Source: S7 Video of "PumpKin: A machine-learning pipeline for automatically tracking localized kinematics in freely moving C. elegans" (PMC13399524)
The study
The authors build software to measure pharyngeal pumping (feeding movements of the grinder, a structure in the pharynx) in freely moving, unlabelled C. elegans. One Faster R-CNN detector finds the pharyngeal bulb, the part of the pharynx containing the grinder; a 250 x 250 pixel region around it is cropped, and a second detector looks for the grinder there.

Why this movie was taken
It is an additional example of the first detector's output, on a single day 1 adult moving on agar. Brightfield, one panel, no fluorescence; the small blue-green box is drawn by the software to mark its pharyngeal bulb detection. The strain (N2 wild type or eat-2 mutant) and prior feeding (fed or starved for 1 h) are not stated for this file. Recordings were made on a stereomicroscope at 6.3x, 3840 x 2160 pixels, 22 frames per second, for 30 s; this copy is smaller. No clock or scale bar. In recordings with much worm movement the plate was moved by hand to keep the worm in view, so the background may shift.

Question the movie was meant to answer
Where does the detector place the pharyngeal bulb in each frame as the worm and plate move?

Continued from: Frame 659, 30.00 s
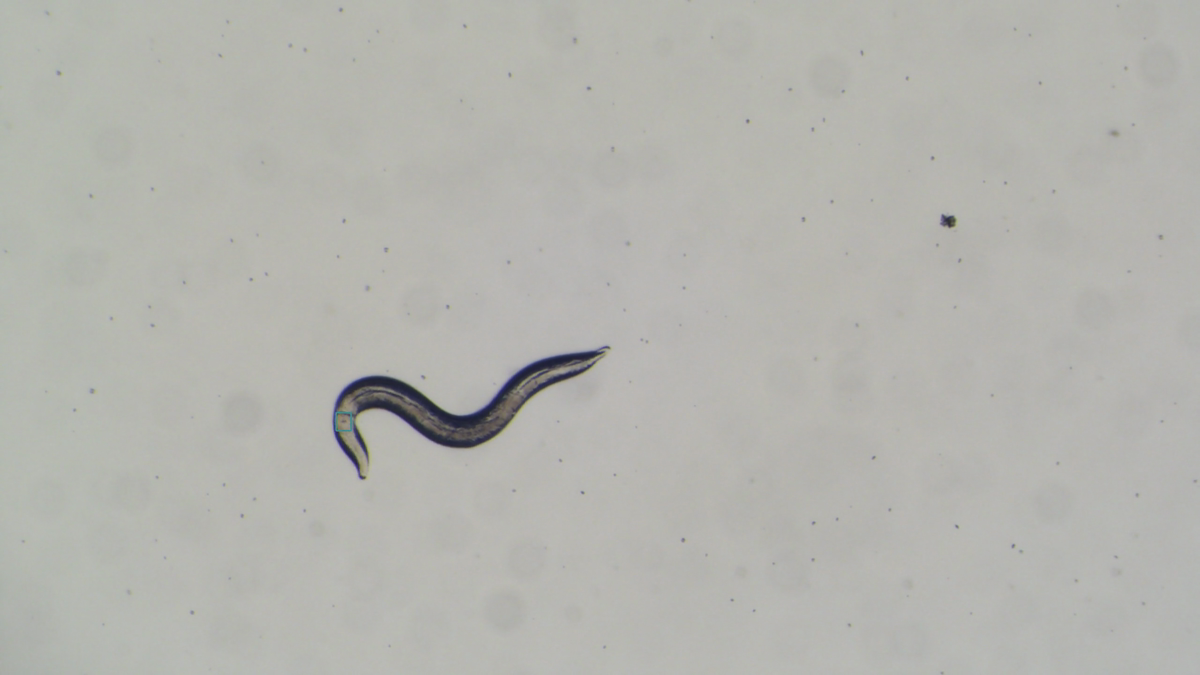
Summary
The worm crawls by sending alternating dorsal and ventral muscle contractions along its body, so the trunk slides through bends that stay nearly fixed on the agar. In other work, AVB and B-type neurons drive forward waves, AVA and A-type neurons drive backward ones (PMC5780044), and RMD and SMD move the head.

Here the worm crawled forward at first, stalled at about 3.4–5.2 s with a backward slip of about 5% of body length, then resumed. From about 7.1 to 10.6 s it backed up in three bouts totalling about a quarter of a body length, with new bends forming at the tail, then crept forward again with no omega turn. It kept that direction to 30.00 s, pausing near 16.5–17.0, 19.1–19.5, 23.1 and 25.6–27.5 s. Relative to the agar particles, the bulb ended about one and a quarter body lengths from its start. The head moved throughout, often faster than the trunk. Pharyngeal pumping, the feeding rhythm, was never resolved.

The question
The detector usually places the bulb at the rear of the pale pharyngeal region, where the terminal bulb meets the intestine. It keeps that anatomical position through a sharp head flexure (0.00 s), most of the reversal, forward crawling (18.51 s), a nose flick (22.89–23.25 s) and the final hook (30.00 s), and also while the plate moves. A dark spot inside the box, probably the grinder, supports the placement in many frames.

It fails in three short episodes. Detection flickers off between about 3.97 and 4.19 s as the head curls. During the reversal, the box slides ahead of the bulb at 8.57 s, jumps to the tail at 8.66 s, and sits probably on the anterior bulb at 8.75–8.84 s. Near 24.8 s it shifts ahead once (24.71 s) and disappears once (24.89 s) although the head is nearly straight. Among 330 frames, every second one of the recording, 3 have no box and 5 have a misplaced one, so about 98% are anatomically plausible. In the companion grinder movie of what is clearly the same animal, the cropped view still contains the bulb at 8.66–8.84 s, so such errors are probably corrected before the grinder search.

The movie answers the question well for anatomical plausibility, but half the frames were not examined and no independent annotation measures the error.

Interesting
1. Some nose movements became body bends (21.88–22.80 s), whereas others flicked back while the neck bend persisted (19.06–19.33 and 22.89–23.25 s). Fast RMD-like drive may add to slower SMD drive. The movement difference is clear, the neurons a guess. Calcium imaging and selective silencing of each class could test it.

2. The head kept opening and hooking on one side during the short reversal, and from about 10.0 s it began a new opposite bend that started at the nose while the trunk was still backing. The backward-travelling wave therefore does not explain that bend. Tyramine from RIM suppresses head movements during reversals (PMC4562599, PMC8570696), so suppression may have been weak here, but the trigger cannot be told from posture. Confidence is low. Compare touch-evoked and spontaneous reversals, and *tdc-1* or *lgc-55* mutants, with curvature tracked at full frame rate.

3. Between about 25.6 and 27.5 s, a head bend unwound without passing into the trunk, although the next one did. Drive to the trunk may be briefly gated off. The decoupling is fairly clear, the cause uncertain, since traction could contribute. Image B-type activity alongside posture, and vary agar stiffness.

